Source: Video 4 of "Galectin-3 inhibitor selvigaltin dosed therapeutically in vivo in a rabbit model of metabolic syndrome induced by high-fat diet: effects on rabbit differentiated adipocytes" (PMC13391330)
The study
Male New Zealand White rabbits ate a regular diet or a high-fat diet for 12 weeks. Some high-fat animals received oral selvigaltin (0.3, 1.0 or 5.0 mg/kg) in the last four weeks. Preadipocytes isolated from visceral fat were differentiated in culture into adipocytes, whose mitochondria, superoxide and lipid droplets were examined.

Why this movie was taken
It is one of the live time-lapses used to measure mitochondrial movement, one per animal group. Cells are stained with MitoTracker Green (green, mitochondria) and imaged by fluorescence microscopy with a 63x oil objective. The file has no caption or label, so the group is unsure: possibly high-fat diet plus 1.0 mg/kg selvigaltin if files follow the paper's group order. Single panel, 13 frames. Recordings last 180 s; the methods give both 15 s and 5 s intervals, and 13 frames fit 15 s. No scale bar.

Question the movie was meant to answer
What shape are the mitochondria in these living cells, and how do they move over three minutes?

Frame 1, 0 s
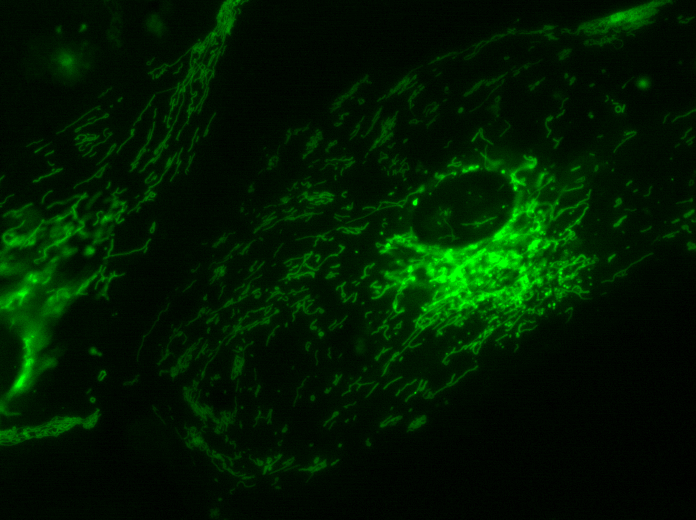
These cells grew from visceral-fat preadipocytes of a rabbit and were differentiated in culture; the animal's treatment group is uncertain. Their mitochondria supply ATP and oxidise fuel, and they continually fuse, divide and travel, in mammalian cells mostly on microtubules driven by kinesin and dynein. High-fat feeding and the galectin-3 inhibitor could shift that balance, so the recording asks what shape the organelles take and how far they move in three minutes. MitoTracker Green labels mitochondrial mass more than membrane potential, so brightness is not a direct readout of activity.

At the start, the central cell is broad and flat, and its mitochondria are polarised around the nucleus, the oval area largely free of label. They pack into a dense mass along one side, where the cell is probably thicker and overlapping organelles add their signal; the few filaments across the nucleus presumably lie above or below it. Toward the periphery the population is mostly separate short rods and curved threads, with some dots and longer filaments, rather than one connected network. Many align with the cell's long axis, as do those in the neighbour's narrow extension, suggesting microtubule tracks. In the flat end farthest from the nucleus, mitochondria curve around one roughly round, nearly empty patch less than half a nucleus long, which could be a lipid droplet, a vacuole or just thin cytoplasm. Elsewhere no large round gaps betray big droplets, so this cell looks lightly lipid-loaded, though lipid is unstained. Motion cannot yet be judged.

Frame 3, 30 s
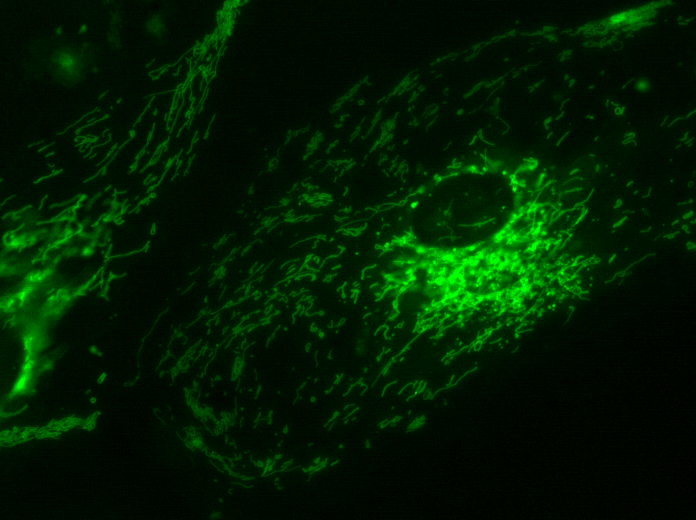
Over these 30 s most mitochondria bend, slide and reorient where they are, and only a few travel. Nearly all the area they occupied at the start is still occupied, so most are probably tethered to the cytoskeleton or endoplasmic reticulum, or pausing between motor-driven runs. The clearest traveller is a short rod between the perinuclear mass and the cell margin: it moves end-first away from the mass, covering about a quarter of a nuclear length, and arrives beside rods near the margin. A straight run along the rod's own axis is what a motor on a microtubule would produce. Behind it, a long thread leaving the mass also reaches farther along the cell axis, although end-to-end alignment with another organelle could look the same.

In the neighbour, a thin tubule leaves the bundled extension and at first ends at the tip of a rod; by 30 s it has pushed past that rod. Beyond the central cell's nucleus, an elongated mitochondrion folds back on itself into a compact zigzag within 15 s, so these organelles are flexible enough to be buckled by forces along their length. Within the crowded mass individual filaments become slightly easier to distinguish, but a small focus change could do this, so it is not evidence of fragmentation. No fission or fusion can be established at this sampling rate.

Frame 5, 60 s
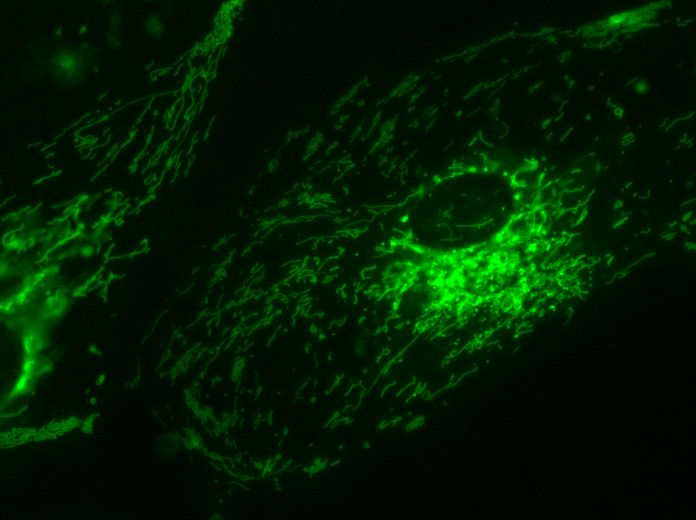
A few mitochondria now make directed excursions while most still wriggle in place, so transport is selective rather than general. The long thread leaving the perinuclear mass keeps lengthening in the same direction, and its fine tip now touches a hooked mitochondrion nearer the cell margin. This persistence strengthens the case for motor-driven pulling along a microtubule. In the neighbour, the thin tubule from the bundled extension keeps growing, fastest after 45 s, and lines up with filaments farther back to form one long arc. In other mammalian cells, kinesin-1 pulls out such tubules and their fusion builds the peripheral network (PMC7478960). Fusion here would let mitochondria share membrane and matrix contents, but close apposition would look the same.

At the central cell's far edge, a long slender thread reaches toward a small hooked organelle at 30 s, then by 45 s is broken. The outer piece is joined to that organelle, and the gap is still open at 60 s. This looks like fission with the severed end handed to a neighbour, although a thinned segment too faint to see could also leave a gap. A bright body beside the nucleus moves along its margin between 45 and 60 s, while the perinuclear mass and the filaments over the nucleus largely keep their places. These local events show no overall shift toward fragmentation or a connected network.

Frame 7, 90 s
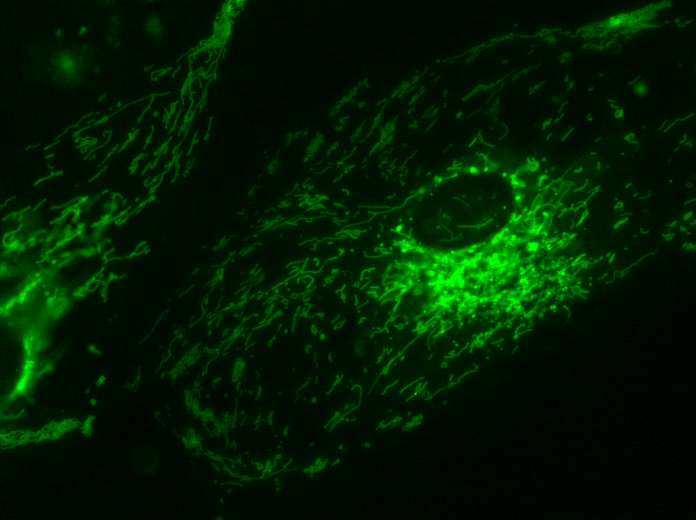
Mitochondrial contacts made earlier are now coming apart, so much of this remodelling is transient. By 75 s the long thread from the perinuclear mass has separated from the hooked mitochondrion, and the gap remains at 90 s. That partner lengthens toward the margin while its inner free end shortens: it slides outward along its own length, drawn around its bend like a rope around a corner, until its leading end lies among the rods at the margin. Pulling at that leading end explains this without the thread having passed its tip across. Brief "kiss-and-run" fusion, known from other cells (PMC3359327), would also fit the contact, but matrix exchange was not tested.

In the neighbour, the thin tubule has already lost its connection to the bundle by 75 s, and by 90 s its freed end has drawn back farther. It stays in line with the filaments behind it, so its attachment appears to have been exchanged from one end to the other. The break in the far-edge thread stays open, which favours a real division there. Beyond the central cell's nucleus, the compact zigzag opens into a hooked thread, showing that folding is reversible. The bright body makes a second step along the nuclear margin by 75 s and then pauses, as motor-driven cargo often does. The perinuclear mass and most peripheral rods stay in place, so transport remains sparse.

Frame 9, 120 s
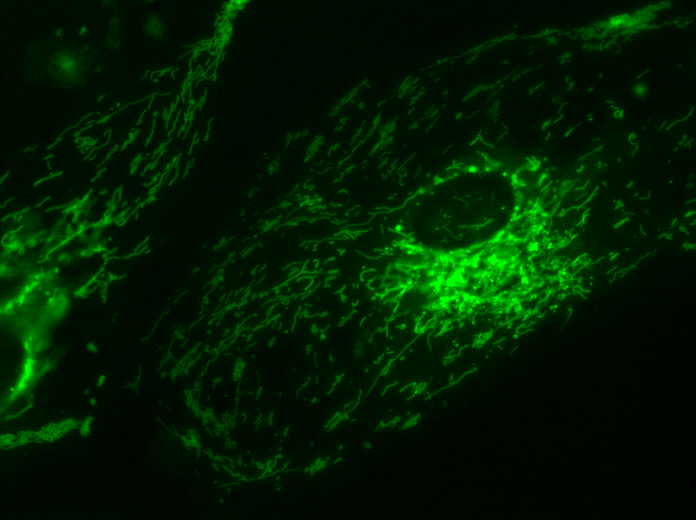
A long-range run begins: a thin filament at the edge of the perinuclear region, beyond the nucleus, leaves the perinuclear mitochondria and heads outward along the cell axis, covering roughly a third of a nuclear length by 120 s. It stays straight and points along its path, as expected for a mitochondrion carried on a microtubule.

The long thread from the perinuclear mass meets its peripheral partner a second time and then parts from it again. By 105 s the partner has finished sliding around its bend and is nearly straight, and the thread's tip touches its side; by 120 s a gap has reopened. Repeated meeting probably reflects both organelles using a shared microtubule track. Brief fusion followed by fission remains possible, but simple touching would look the same.

In the neighbour, a short end piece separates from the detached tubule by 120 s. The rest of the tubule now ends at the tip of a rod, so this network is being rewired in small pieces, probably by fission. Beyond the nucleus, the hooked thread curls into a small loop with a tail, so its shape is still changing in both directions. Filaments inside the perinuclear mass rearrange without dispersing. Most peripheral rods hold their positions, and the population shows no clear trend toward fragmentation or networking.

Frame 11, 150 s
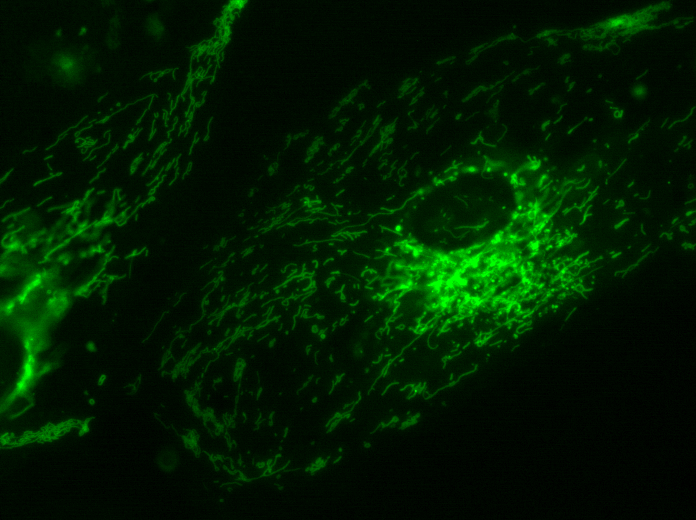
Two mitochondria beyond the nucleus now travel in opposite directions, so long-range transport is under way in both directions even though most of the population stays put. The filament that left the perinuclear region makes the fastest move so far, covering about 0.4 of a nuclear length outward between 120 and 135 s, apparently as one organelle, then slows beside the looped mitochondrion. By 150 s that looped mitochondrion has opened and seems to have divided: a straight rod, probably its tail, lies closer to the perinuclear mass, while a short curved piece remains beside the newly arrived filament. Opposed pulls by kinesin and dynein could straighten and split it, but the moment of separation falls between frames and an overlap of two organelles cannot be excluded.

The long thread leaving the mass touches its partner a third time at 135 s, now through a bent bridge, and by 150 s they are apart and the thread has gone wavy, perhaps because tension along it has eased. In the neighbour, the end piece shed by the tubule is fully separate by 135 s. A hooked rod at the margin near the perinuclear mass straightens by 135 s, while below that mass a thread curls into a clearer hook. The mass looks more granular, but a slight focus shift could explain this, so it does not indicate fragmentation. Most peripheral rods keep their places.

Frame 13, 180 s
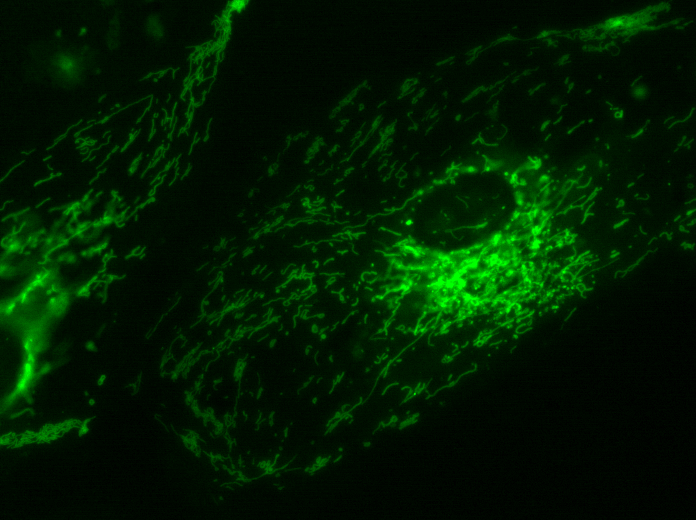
The long mitochondrion leaving the perinuclear mass is under tension again and meets its peripheral partner a fourth time. At 165 s it has drawn back, curled and widely separate; by 180 s it has re-extended and straightened, and it runs as one nearly continuous line into the partner and the rods near the margin. Repeated contact along the same path favours a shared microtubule track with intermittent motor pulling. Fusion remains possible, but touching would look the same.

Beyond the nucleus, the straight rod continues toward the nucleus, apparently reaching the edge of the perinuclear filaments by 165 s, where it can no longer be told apart at 180 s. The curved piece left behind slides along the filament that arrived from the perinuclear region until the two form one arc, a possible fusion. The bright body beside the nucleus holds still until 165 s, then steps back the way it had come, so it reverses, as cargo carrying opposing motors can.

Over three minutes these mitochondria have remained mostly separate rods and threads that flex locally. About 70% of the area they first occupied is still occupied at the end, and neither the number nor the length of peripheral pieces shows a trend, so there are few directed runs and no net fragmentation or networking. With the animal group uncertain, this pattern cannot be attributed to diet or selvigaltin.

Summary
Mitochondria in these cultured rabbit adipocytes supply ATP and oxidise fuel. Motors and cytoskeletal tethers probably determine where they sit and move. Throughout, the central cell keeps a dense perinuclear mass beside separate peripheral rods and threads, many aligned with its long axis. From 0 to 30 s most organelles bend in place while one short rod runs outward to the margin. By 45 s a slender thread at the far edge breaks, and its outer piece stays with a neighbouring organelle. By 60 s a long thread from the mass touches a hooked partner near the margin, and in the neighbour a thin tubule extends and joins the line of filaments behind it. By 75 s the thread has parted from its partner and the tubule has left the bundle it grew from. Thread and partner meet again at 105, 135 and 180 s, consistent with intermittent pulling along a shared track. Between 90 and 135 s a filament runs outward beyond the nucleus, and by 150 s a looped mitochondrion there opens and apparently divides, its rod-shaped part moving toward the mass. Local remodelling and occasional runs continue while the overall distribution hardly changes.

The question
The movie answers this partly. Peripheral mitochondria are mostly separate short rods and curved threads, with some dots, loops and long filaments; this is clear at 0 s and still true at 180 s. Most flex or shift locally: about 70% of the area occupied at the start is still occupied at the end. A few make directed runs, outward from 0 to 30 s and from 90 to 135 s, and inward from 135 to 165 s; the fastest covers about 0.4 of a nuclear length in one interval. Shape inside the perinuclear mass is unresolved because organelles overlap and focus varies. Absolute speeds cannot be given without a scale bar, and 15 s sampling (itself inferred) misses fast runs and cannot prove fusion or fission. One recording of uncertain group cannot show an effect of diet or selvigaltin.

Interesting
The long thread meets the same partner repeatedly (60, 105, 135 and 180 s). This could mean a shared microtubule or brief fusion, as paired fusion and fission occur in other cells (PMC3359327). I am confident of the repeated contact, but not of fusion. Matrix photoactivation with faster imaging and a microtubule label would separate these.

Thin tubules extend, break and stay with a new partner, at the far edge (45 s) and in the neighbour (by 75 s). In other cells kinesin-1 draws out such tubules and they carry mitochondrial DNA (PMC7478960). I am confident of the breaks, moderately of the exchange. Labelling nucleoids and matrix together would show whether contents move.

Some mitochondria form loops or small rings: one ring beyond the nucleus persists throughout, while a nearby folded one opens. In other cells, lasso and ring shapes accompany oxidative stress (PMC12377718), but imaging light could also contribute. I am confident of the shapes, not of their cause. Ring counts with superoxide and membrane-potential probes, at several light doses, would test this.

The central cell is broad, with one round empty patch in its far end and no other large gaps in its mitochondrial field, so it may be incompletely differentiated or hold mainly small droplets. My confidence is low, as lipid is unstained. A live lipid dye and later perilipin or adiponectin staining of the same cell would show whether the patch is lipid and whether motion varies with differentiation.

